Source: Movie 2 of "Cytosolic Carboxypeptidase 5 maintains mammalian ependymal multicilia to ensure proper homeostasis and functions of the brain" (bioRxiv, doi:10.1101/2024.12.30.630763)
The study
Ependymal cells line the brain ventricles and carry bundles of motile cilia on their apical surface. CCP5, encoded by Agbl5, removes glutamate side-chains from proteins such as the tubulin of ciliary microtubules. The authors made a mouse allele, Agbl5 M1, in which the region from the start codon to intron 8 (the N-domain and part of the carboxypeptidase domain) is replaced by a tdTomato reporter, and examine the ependymal cilia.

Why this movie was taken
It is part of the high-speed imaging of cilia in mutant mice, for comparison with wild-type mice of the same age. Single panel, labelled Agbl5 M1/M1 (homozygous mutant), P45 (postnatal day 45). Freshly dissected whole-mount of the lateral ventricle, kept at 37°C and stained with SiR-tubulin, which labels microtubules and so the cilia (grey). Spinning-disk microscope, 100 frames per second, 5 ms exposure; 50 frames, printed clock 0 to 490 ms. Scale bar 10 µm.

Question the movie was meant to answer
What movement, if any, do the cilia on these mutant cells show over about half a second?

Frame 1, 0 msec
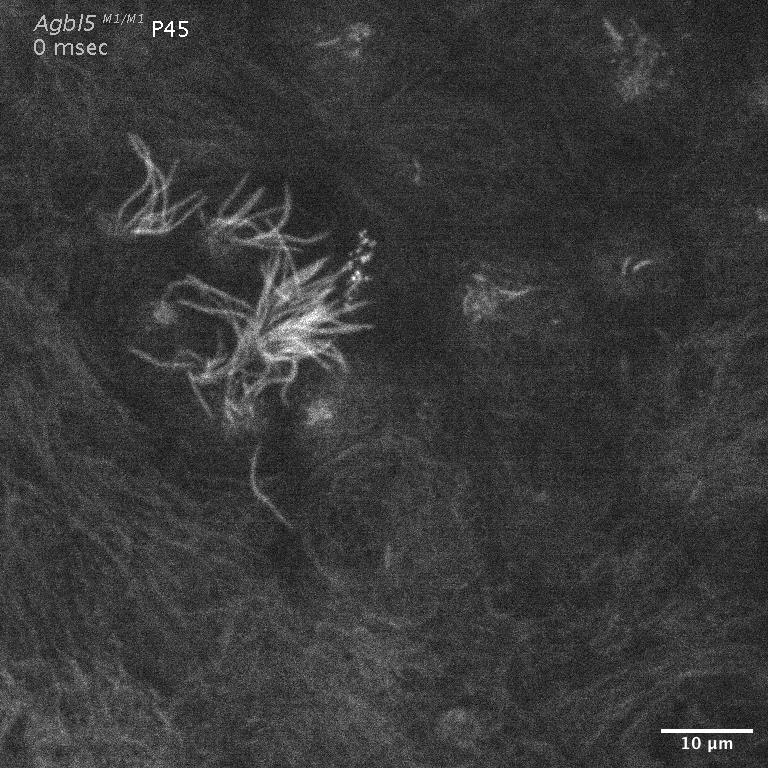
Ependymal cells of the lateral ventricle wall normally move cerebrospinal fluid by beating tufts of apical cilia together. Each motile cilium is built on an axoneme of nine microtubule doublets around a central pair; dynein motors slide neighbouring doublets, and regulated sliding becomes a bend that travels to the tip. Tubulin carries glutamate side-chains, added by TTLL enzymes and trimmed by CCPs. In other work, CCP5 removes the branch-point glutamate, so its loss should leave axonemes over-glutamylated, which could alter dynein activity or how cilia are assembled and oriented. Here the disrupted Agbl5 allele is homozygous, and the test is whether these cilia still beat, and whether they do so together.

At the start, the mutant cells clearly do bear cilia: SiR-tubulin shows long filaments, many close to 10 µm, in one dense tuft and smaller groups beside it. Within the main tuft many cilia lean one way, but others splay sideways or the opposite way, and some cross or curve, so alignment looks incomplete. The beaded spots at its edge are probably cilia cut across by the focal plane. Sparse patches elsewhere may be tufts out of focus or poorly ciliated cells. A 5 ms exposure freezes posture, so bent shapes do not yet establish beating.

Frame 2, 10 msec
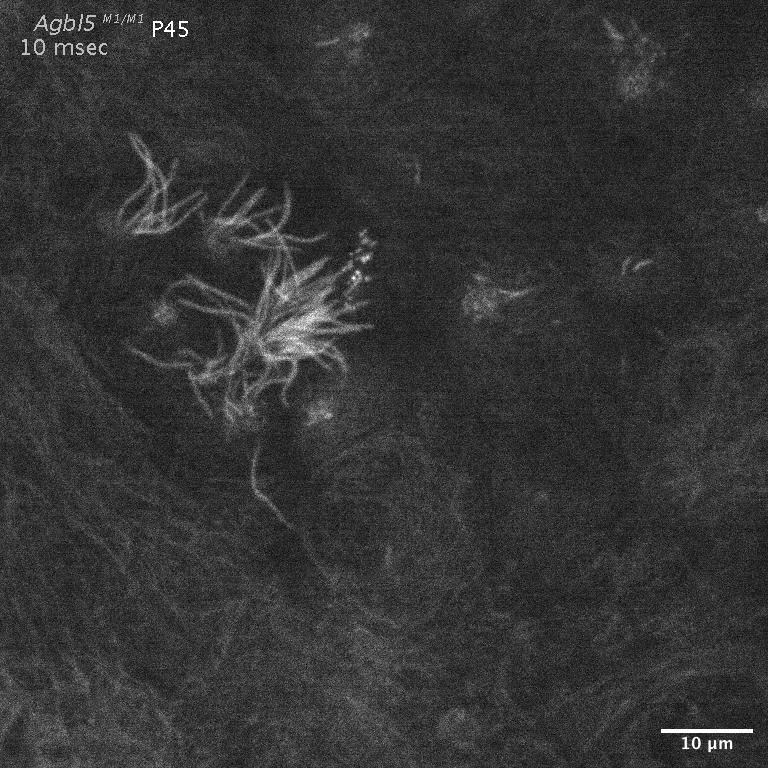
The mutant cilia do not measurably move over these 10 ms. In the main tuft and the groups beside it, the cilia keep their lean, curve and crossings to within about 0.05 µm. In the study's wild-type recording at the same age, the tufts return to nearly the same posture about every 40 ms, roughly 25 Hz, so 10 ms would be a quarter of a cycle and should show tips swept by microns. Published mouse rates vary widely, from about 11 Hz in room-temperature slices (PMC2791093) to over 60 Hz at 37°C (PMC5651853). Cilia can pause briefly at stroke reversal, but it is unlikely that so many in such different postures are all reversing at once.

The bends therefore look more like held shapes than a travelling wave, as expected if dynein-driven sliding is weak, blocked or not converted into bending. The lone filament below the tuft also keeps its kink. One interval cannot exclude slow or intermittent beating, nor show whether over-glutamylation is responsible.

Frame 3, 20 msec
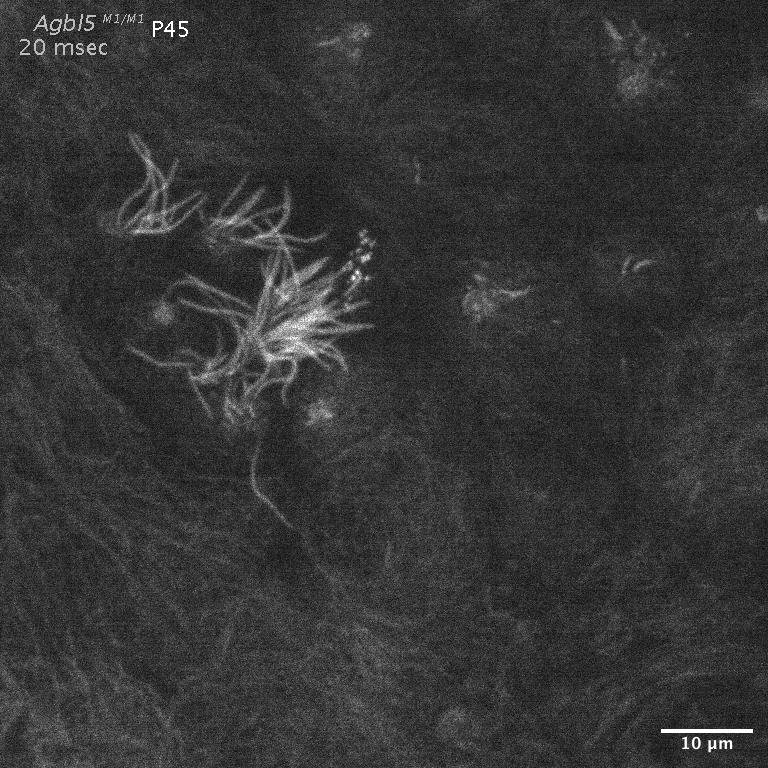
The mutant cilia still hold their postures. After 20 ms, when cilia beating at 10-30 Hz would have covered about a fifth to over half a cycle, the crossed pair in the outer group, the hooked cilia on the near side of the main tuft and the long ones splayed opposite its main lean all keep the same curves, with tips in place. No bend has moved from base to tip. A shared pause at stroke reversal is now harder to argue.

Crowding alone is a poor explanation, because well-separated cilia are as still as those packed in the tuft. They also show no visible sway, so there is probably little strong flow from beating neighbours here. The lone filament is a good example: its kink stays in place to within a few hundredths of a micron, neither sharpening nor travelling. Failed dynein-driven sliding remains plausible, but slow or intermittent beating is still possible.

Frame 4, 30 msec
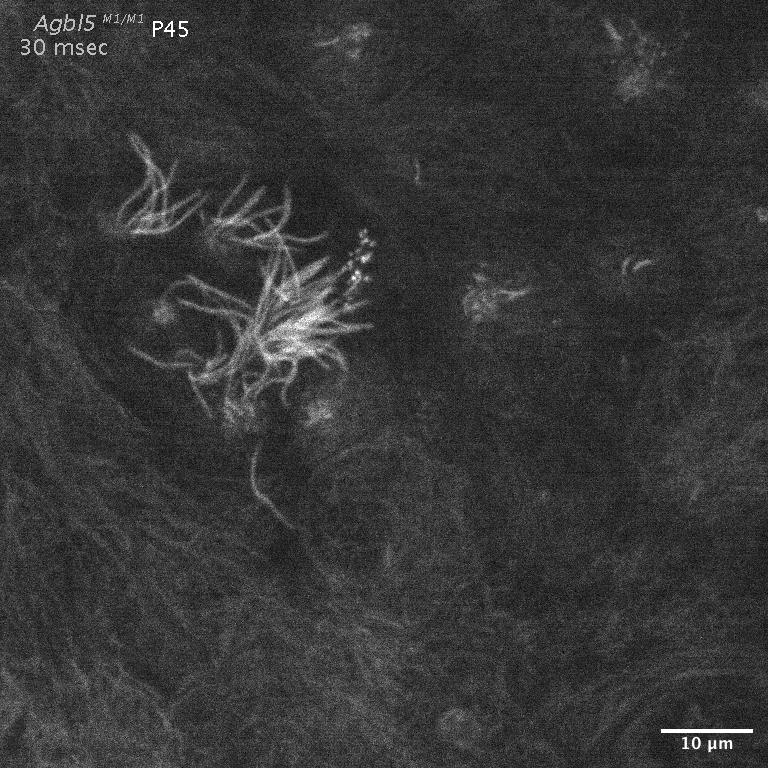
The mutant cilia still do not beat. After 30 ms, about a third to nine-tenths of a cycle at 10-30 Hz, the main tuft and its neighbouring groups keep the same leans, hooks and crossings. The beaded spots at the tuft's edge add a useful test: if they are cilia cut across by the focal plane, even a small stroke should shift or rearrange them, yet their pattern is unchanged. Stillness is not confined to this cluster, since the short curved pair and the small tuft with one projecting cilium, probably on other cells, also hold position.

Failure across separate tufts fits a defect shared by the mutant cells, such as axonemes that cannot turn dynein force into bending, better than one damaged cell. Damage during dissection could also stop many cells, so the wild-type comparison matters. Beating at only a few hertz would still have covered little of a cycle.

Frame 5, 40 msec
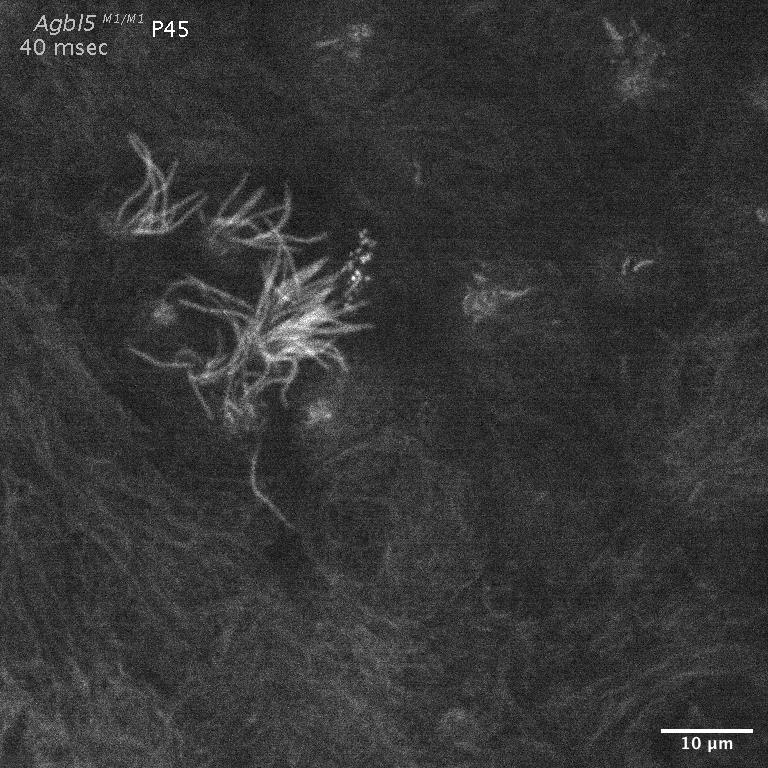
The mutant cilia stay still, and the window now covers a full beat for any cilium working at 25 Hz or faster, though only about 0.4 of a cycle at 10 Hz. The fast end of the normal range therefore looks unlikely here: the crossed outer group, the hooked cilia and the long splayed ones have neither swept out and returned nor passed a bend toward their tips. The slight change in the short curved pair away from the tuft is no larger than flicker.

Holding a curve needs its own explanation, because a relaxed axoneme tends to straighten. These cilia may have been built with a fixed curvature, be held bent by dynein cross-bridges or uneven doublet sliding, or be caught on neighbours or the cell surface. The movie cannot separate these. Lack of thermal jitter does not help, since an axoneme is probably too stiff to show it at this resolution.

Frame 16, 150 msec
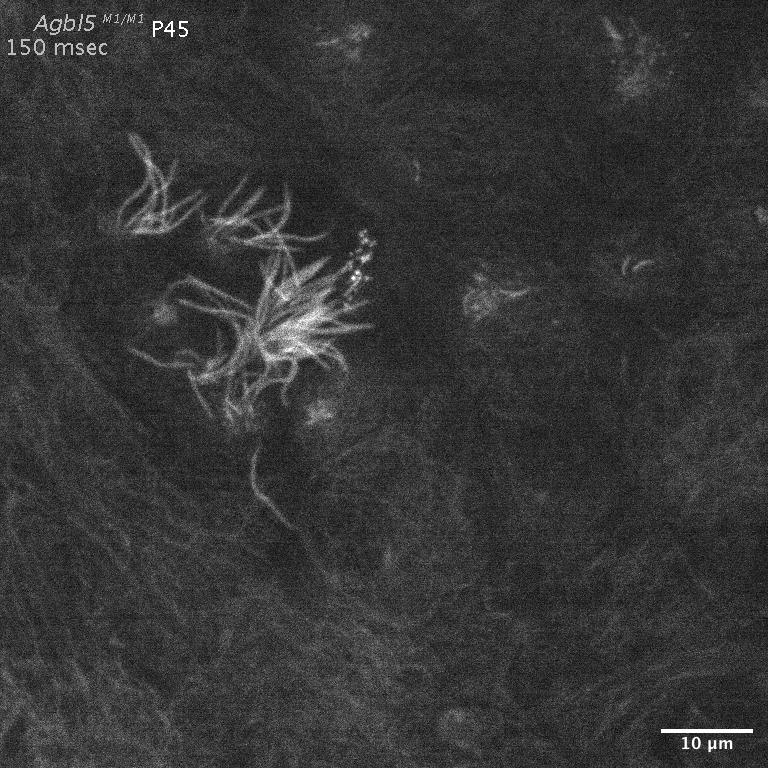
The mutant cilia still do not beat, and the observation now spans a cycle and a half at 10 Hz, or four and a half at 30 Hz. Even a 2 Hz beat would be about a third of the way through its cycle, yet the crossed cilia, hooked cilia, long splayed cilia and beaded spots keep their arrangement. One exception is just appearing: a long cilium of the outer group nearest the main tuft, bowed toward the tuft, has begun to flatten, its mid-length shifting by about 0.1 µm, mostly near the end of this interval. That is far too little for a stroke, and it could still be passive. Ordinary slow beating of the tufts is now unlikely, though long pauses remain possible.

These cilia therefore appear to lack a beat, rather than beating out of step. In other work, flow and beating help ependymal cells align their cilia, so the splayed orientations could partly follow from immotility. SiR-tubulin derives from a taxane, but axonemes are already stable and wild-type cilia in the study's companion recording beat vigorously, so the dye is probably not what stops them.

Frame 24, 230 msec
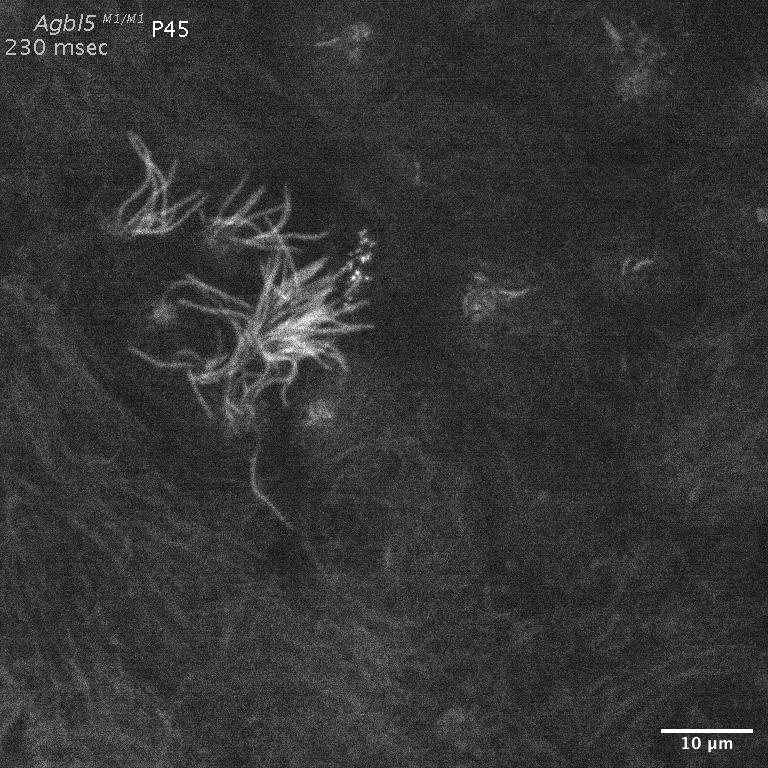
The mutant tufts are still not beating, although the window spans more than two cycles at 10 Hz and nearly seven at 30 Hz. One cilium, however, is clearly moving: the long one in the outer group nearest the main tuft unbends, its mid-length shifting about 0.2 µm away from the tuft since 150 ms, at roughly 3 µm/s. The part closer to the group leads and the outer part lags. The crossed, hooked and splayed cilia around it hold the same shapes, so the tissue has not drifted.

The movement is probably around a hundred times slower than a healthy sweep. It could be a weak dynein-driven bend, elastic straightening after release from a neighbour, or slow flow. In other work, partial dynein or central-pair defects often leave a stiff, small-amplitude or rotating beat; most cilia here show not even that, though sub-resolution motion would be missed. Loss of ATP is a rival explanation for the held curves, because in other axonemes sudden ATP removal locks dynein in rigor; dissection damage could therefore mimic them. Neither the still cilia nor so slow a bend could propel much cerebrospinal fluid.

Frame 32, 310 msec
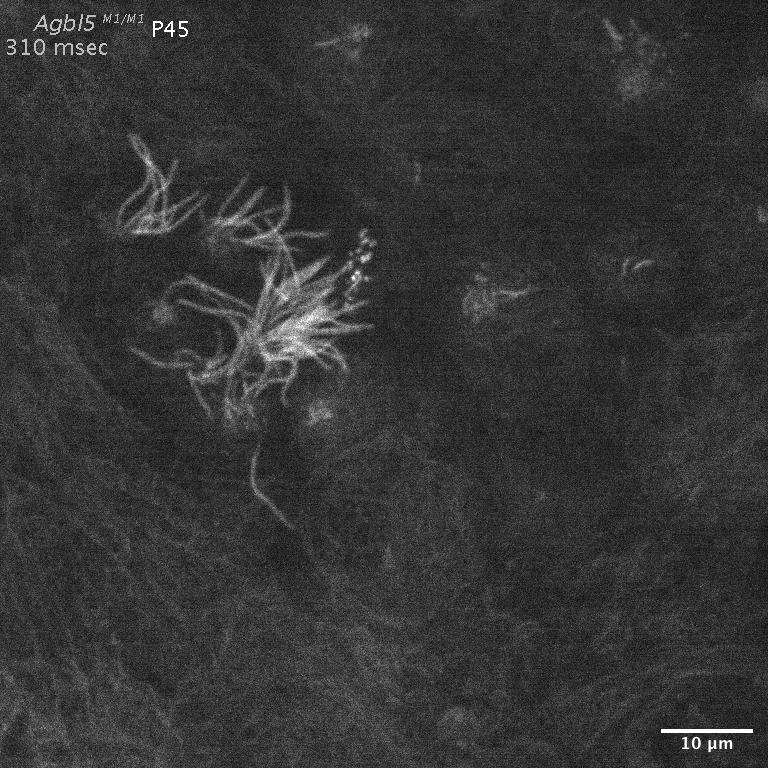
Most mutant cilia remain immotile: 310 ms spans about three cycles at 10 Hz and nine at 30 Hz, and a 2 Hz cilium would have passed its half-cycle. The hooked and splayed cilia, beaded cross-sections and lone filament stay in place. The one moving cilium, in the outer group nearest the main tuft, shifts a further 0.3 µm away from the tuft at nearly 4 µm/s and has now lost its original bow, lying almost straight. Straightening alone could be passive, so what it does next matters.

The stillness of so many others remains informative. In other work, reducing axonemal glutamylation, as in mice lacking TTLL1, changes stroke shape and weakens flow without necessarily stopping the beat, probably by altering inner-arm dyneins. If excess glutamylation acted only through those motors, a weak or distorted beat might be expected in most cilia. These cilia may therefore also have structural axonemal defects, or the cells may have been damaged. Their length shows that axonemes elongated in these cells, but not that dyneins or the central pair are intact; electron microscopy could test that.

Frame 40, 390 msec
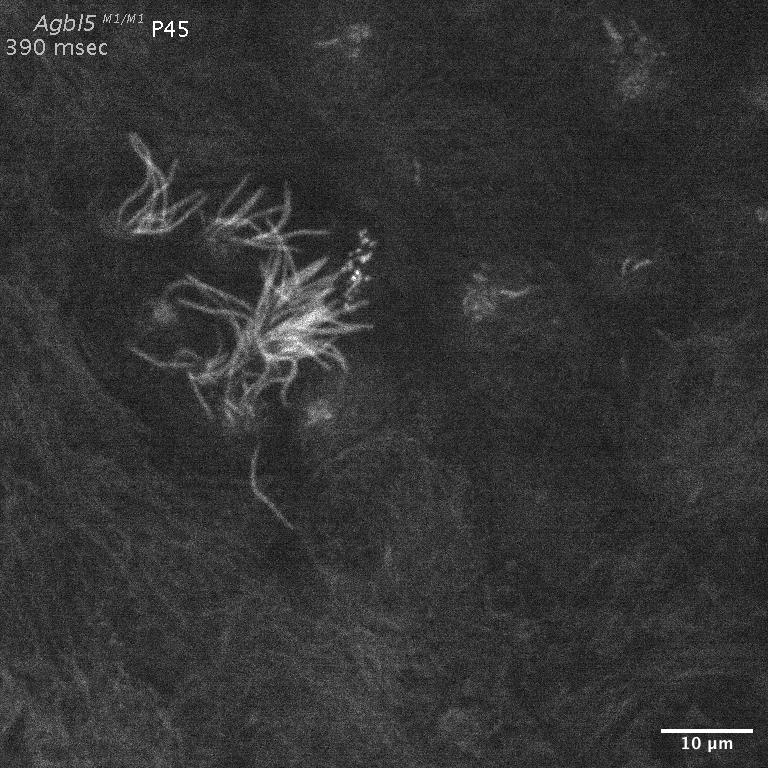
The moving cilium has gone past straight: in the outer group nearest the main tuft it now bows the opposite way, away from the tuft, after a further shift of about 0.25 µm. A simple relaxing rod should stop when straight, so the reversal is better explained by residual dynein-driven bending, or by a bent cilium turning or being released from a contact. The main tuft, hooked cilia and splayed cilia still hold, although 390 ms spans nearly four cycles at 10 Hz and almost twelve at 30 Hz.

The animal's age adds something. In other work, mouse ependymal cells finish building motile cilia within the first few postnatal weeks, and in the study's companion recording at P15 mutant tufts beat vigorously, at roughly 23 Hz. A delay in maturation is therefore an unlikely reason for the missing beat at P45; motility has more probably been lost since, if the animals are comparable. Whether the sparse patches elsewhere mark lost cilia or simply lie out of focus cannot be told here.

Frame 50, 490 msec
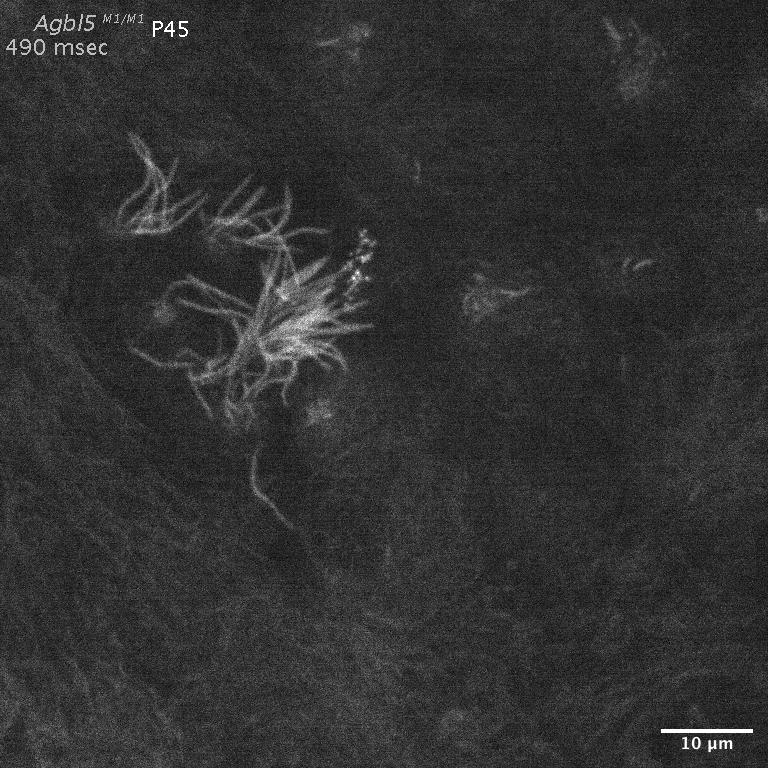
The mutant tufts finish without a rhythmic beat, after almost five cycles at 10 Hz and nearly fifteen at 30 Hz. A few single cilia do move slowly. In the outer group nearest the main tuft, the reversing cilium bows about another 0.2 µm away from the tuft at over 2 µm/s without turning back, and a second, thinner cilium leans over by about 0.3 µm. In the farther outer group one cilium has crept about 0.2 µm since the start, including a little in this interval. The hooked and splayed cilia and beaded spots keep their places.

So these cells keep long cilia, a few of which may retain weak motor activity, but produce no effective stroke. The one-way bend could be half of a cycle near 1 Hz, too slow to judge here. In other work, mice lacking CCP5 cannot form functional sperm flagella (PMC11649768), so an axonemal defect is plausible, perhaps through excess glutamylation. If this near-immotility is widespread, cerebrospinal fluid flow near the wall would probably suffer; zebrafish lacking ccp5 develop hydrocephalus (PMC5269731). Most of the evidence comes from one in-focus cluster, so more mutant cells are needed to exclude dissection damage or slow beating.

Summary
Ependymal cilia normally move cerebrospinal fluid when dynein slides their microtubule doublets and the sliding becomes a travelling bend. CCP5 trims glutamate from axonemal tubulin, so its loss may disturb the motors, the axoneme or both. From 0 to 490 ms these Agbl5 M1/M1 cells bore long, SiR-tubulin-labelled cilia that did not beat. That is about five cycles at 10 Hz and fifteen at 30 Hz, yet most cilia kept their leans, hooks and crossings to within about 0.05 µm, and the beaded spots kept their pattern.

A few single cilia moved slowly. One long cilium, reaching from an outer group past the main tuft, was nearly still until about 140 ms, then unbent, was straight near 300 ms and ended bowed the opposite way. Its middle moved about 1.2 µm at 2-4 µm/s and was still moving at the end. Two others shifted by 0.2-0.4 µm, one of them only after about 380 ms. Neighbouring cilia stayed level, so the tissue did not drift. The cells therefore kept their cilia but produced no stroke able to propel fluid.

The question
These mutant cilia show no rhythmic beating over half a second; only a few bend or lean, slowly and one way. For the in-focus cilia the answer is clear at normal beat frequencies. The study's wild-type recording at the same age shows what was missing: dense tufts sweeping together at about 25 Hz, probably around a hundred times faster than the quickest movement here.

The answer is partial for very slow or intermittent beating, for out-of-focus cilia and for other cells. In the companion recording of the same mutant at the same age, other sparse tufts swing slowly and out of step, so loss of movement is not universal. The wild-type beat makes the dye or 37°C imaging unlikely causes, but damage to this one sample, or an indirect effect of CCP5 loss, remains possible.

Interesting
1. One cilium reverses its bend while its neighbours hold still. The change passes outward along it at roughly 30 µm/s, probably about ten times slower than a normal bend. The reversal is certain; residual dynein activity is a reasonable guess, but rotation, weak flow or release from a neighbour could do it. Record for many seconds with tracer beads, then add a dynein inhibitor; only active bending should stop.

2. Immotile cilia hold very different curves. They may be built bent, locked by dynein or caught on neighbours. The held shapes are clear; a structural axonemal defect is a moderately likely guess. Electron microscopy could examine doublets, dynein arms and central pair; supplying ATP to permeabilised cilia would test whether the motors can still work.

3. Motility may be lost with age. In the companion P15 mutant recording, many tufts beat at about 23 Hz but in differing directions, whereas here the cilia are sparse, splayed and nearly still. Cilia that are misaligned early and then fail or are shed would fit, though these are different animals and sparseness may partly reflect focus. Basal-foot staining, z-stacks and beat recordings at several ages would show whether misorientation, immotility or cilium loss comes first.

